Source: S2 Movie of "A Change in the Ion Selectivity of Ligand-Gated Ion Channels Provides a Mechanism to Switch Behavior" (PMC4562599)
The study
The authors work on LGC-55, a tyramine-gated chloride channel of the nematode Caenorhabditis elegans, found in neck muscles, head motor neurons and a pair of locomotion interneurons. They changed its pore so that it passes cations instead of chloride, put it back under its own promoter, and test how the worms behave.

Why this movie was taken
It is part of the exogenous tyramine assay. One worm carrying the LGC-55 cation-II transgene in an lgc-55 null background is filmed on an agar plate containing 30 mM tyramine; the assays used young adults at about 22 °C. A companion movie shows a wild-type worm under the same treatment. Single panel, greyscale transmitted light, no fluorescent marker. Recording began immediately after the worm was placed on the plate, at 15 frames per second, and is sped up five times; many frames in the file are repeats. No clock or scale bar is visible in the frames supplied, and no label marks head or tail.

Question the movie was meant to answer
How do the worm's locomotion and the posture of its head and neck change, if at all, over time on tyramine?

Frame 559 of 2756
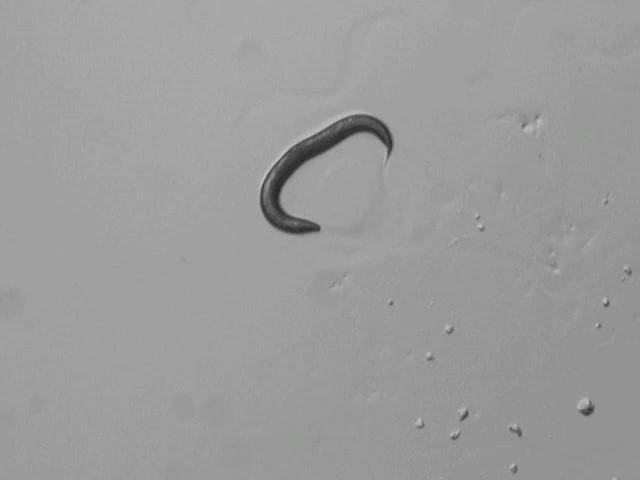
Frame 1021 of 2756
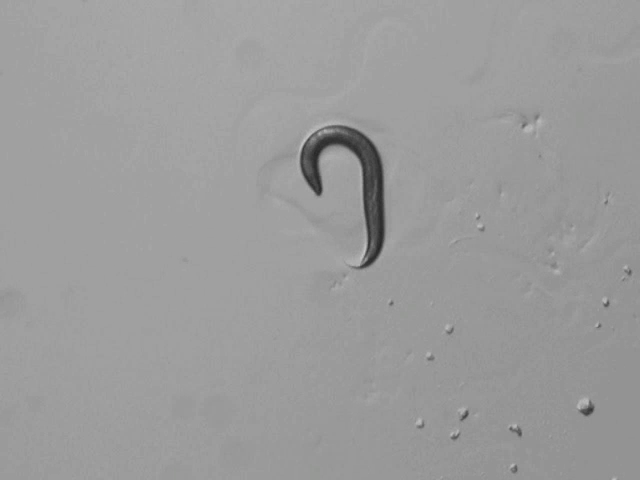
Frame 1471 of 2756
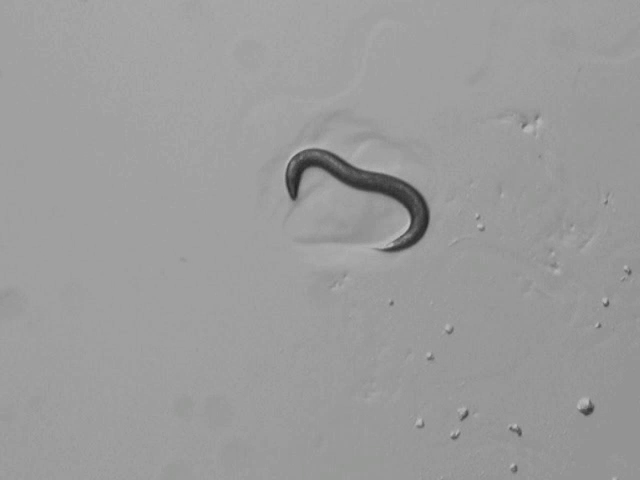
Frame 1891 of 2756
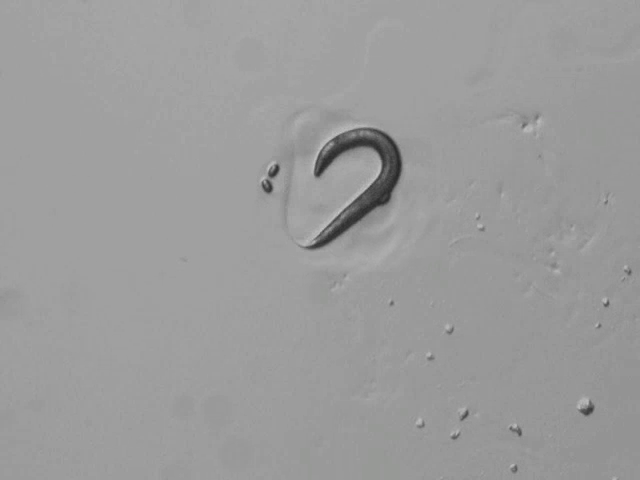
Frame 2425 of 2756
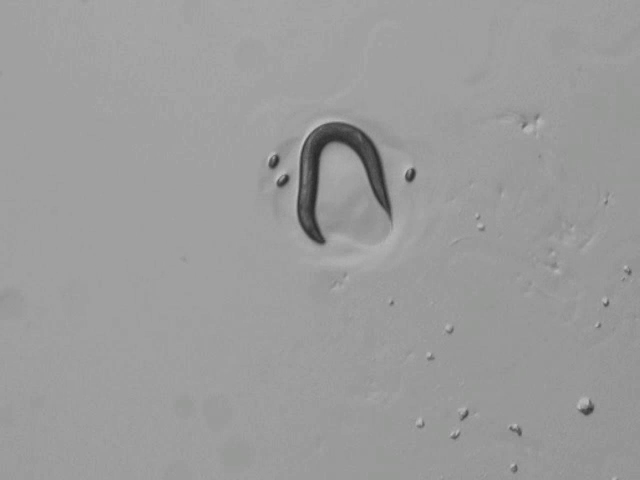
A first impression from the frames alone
Two-sided crawling turns into persistent ventral circling that lasts to the end. Seen: the neck swings almost equally to both sides in frames 1–37. From about frame 120 the head swings between nearly straight and deep inward bends, and the worm circles in one direction for about 34 laps. The eggs emerge on the inner flank, so inward is ventral. Established: C. elegans turns are commonly biased ventrally, but the worm does not normally keep circling like this. Inference: an evenly excited neck should stiffen symmetrically, so a steady dorsal-ventral offset laid over an intact rhythm suggests unequal drive. Cation LGC-55 may act more strongly on ventral neck muscles or their motor neurons, or SER-2 may reduce GABA release onto ventral muscle. A background-mutation or mosaic-transgene effect in this one animal is also possible.

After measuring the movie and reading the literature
Engineered worm circles belly-inward on tyramine
One worm whose inhibitory tyramine channel was made excitatory began with balanced bends on tyramine, soon lost its back-side bends while still making waves, and ran about 34 tight circles with its belly inward; the cause was not tested.

What cannot be settled comes first: this is one worm, with no sibling, no tyramine-free track and no ser-2 double, so the cause is untested.

What is seen is clear. On 30 mM tyramine the worm, whose tyramine channel had been engineered to excite, begins with nearly balanced bends (mean curvature 0.21 rad per body length over 10 samples). From frame 56 its body is bent inward in 541 of 541 sampled frames, against 7 of 11 before. It makes 34.1 anticlockwise turns after frame 121, crawling forward, in circles tightening to about 0.22 body lengths in radius. The travelling wave persists. The first reader was right apart from the onset, nearer frame 55 than 120, and the head, which later seldom straightens.

Inward is ventral: there is no egg at frame 1736, one on the inner mid-body flank at 1741, and two more inside at 1776-1786.

The bias begins as a loss of outward, dorsal bends: the head's outward trough shrinks from -7.8 to -1.4 while inward peaks do not grow until later. It involves the whole body. At onset the midbody is more biased than the lag-matched head, by 0.88; from frame 600 the head exceeds the midbody by 1.2-1.5. The early result speaks against a head-only origin, but rests on 12 samples, and a similar difference existed before onset.

The reader argued that even excitation should stiffen the neck symmetrically, so circling needs unequal drive. Published work undermines this: driving dorsal and ventral SMD neurons together gives immediate ventral circling (PMC6010301), and the source places LGC-55 in SMD neurons. SER-2 also weakens GABA release on ventral muscle, and VD-ablated worms circle ventrally, though at 2.20 body lengths (PMC3614513). A SER-2 effect along the body plus head-neuron depolarisation, revealed by sustained forward drive, fits best. This is inference.

The other movies neither repeat nor exclude it. The wild-type worm on tyramine curves one way in 218 of 218 backing frames, less strongly, but leaned that way beforehand and its ventral side is unproved. The touch clip is too short. Animal-specific bias and mosaicism remain open; a roller marker does not.

The source draws the loops in Fig 5A, probably from this worm, but calls them a long forward run. I found no mention of ventral bias there or in the searches. This is a new instance of known ventral circling.

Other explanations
1. SER-2 in VD/RME alone, with the channel only supplying forward drive through AVB (20%). For: body-level offset at onset; SER-2 acts in RME and VD (PMC6062986). Against: circles about tenfold tighter than VD ablation; later head excess. No ser-2 test.
2. Unequal cation LGC-55 in ventral neck muscle, including mosaicism (9%). For: zfEx40 is an extrachromosomal array; later head excess. Against: the head does not lead at onset. Untested.
3. Bias of this animal or a background mutation, unrelated to tyramine (8%). For: n = 1; no pre-tyramine track. Against: near-zero mean in frames 1-50, but only 10 samples. A roller marker is excluded: coinjection marker is lin-15.
4. Following its own groove (3% as cause). For: visible grooves, nearly fixed lap centre. Against: bias present before the first lap is repeated. May help maintain the circling.
5. Image artefact (<1%): stage jump, egg contact and midline traces checked.

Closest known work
Nearest: PMC6010301 (opened). trp-1 trp-2 mutants, SMDD ablation and optogenetic drive of SMDs give ventral circling during forward movement. Same: direction, kept undulation. Differs: no tyramine, no LGC-55.
PMC3614513 (opened; Tyramine/SER-2): tyramine lowers GABA release onto ventral muscle; VD-ablated worms circle ventrally at 2.20 BL radius. Differs: circling from ablation, wider; ser-2 mutants unbiased.
PMC6062986 (opened): SER-2 lowers RME calcium and deepens omega-turn head bends. Differs: no sustained circling.
PMC4562599 (source, opened): draws the loops only.
Left as new: that the loops in one cation-II worm on tyramine are ventral, begin by loss of dorsal bends along the body, and later become head-dominated. Searches 12, 13, 24, 28, 34, 39 (titles and abstracts only) found no paper stating this.

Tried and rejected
- Neck-only stiffening: rejected as a description; midbody and posterior share the offset.
- Head-first origin: the lag-matched test came out against it at onset (midbody above head by 0.88), with only 12 samples and a similar baseline difference.
- Pure deepening of ventral bends: rejected at onset; inward peaks did not grow until later.
- Ventral side in S1: no vulva or eggs recognised; the leftward head curl at frames 41-121 suggests ventral only by the usual omega-turn rule.
- S1 coil frames: the midline crosses itself, not used.
- S4 as a no-tyramine control: too short, posture-bound.
- Roller marker: excluded (lin-15).
- First S1 segmentation caught groove shadows; replaced.

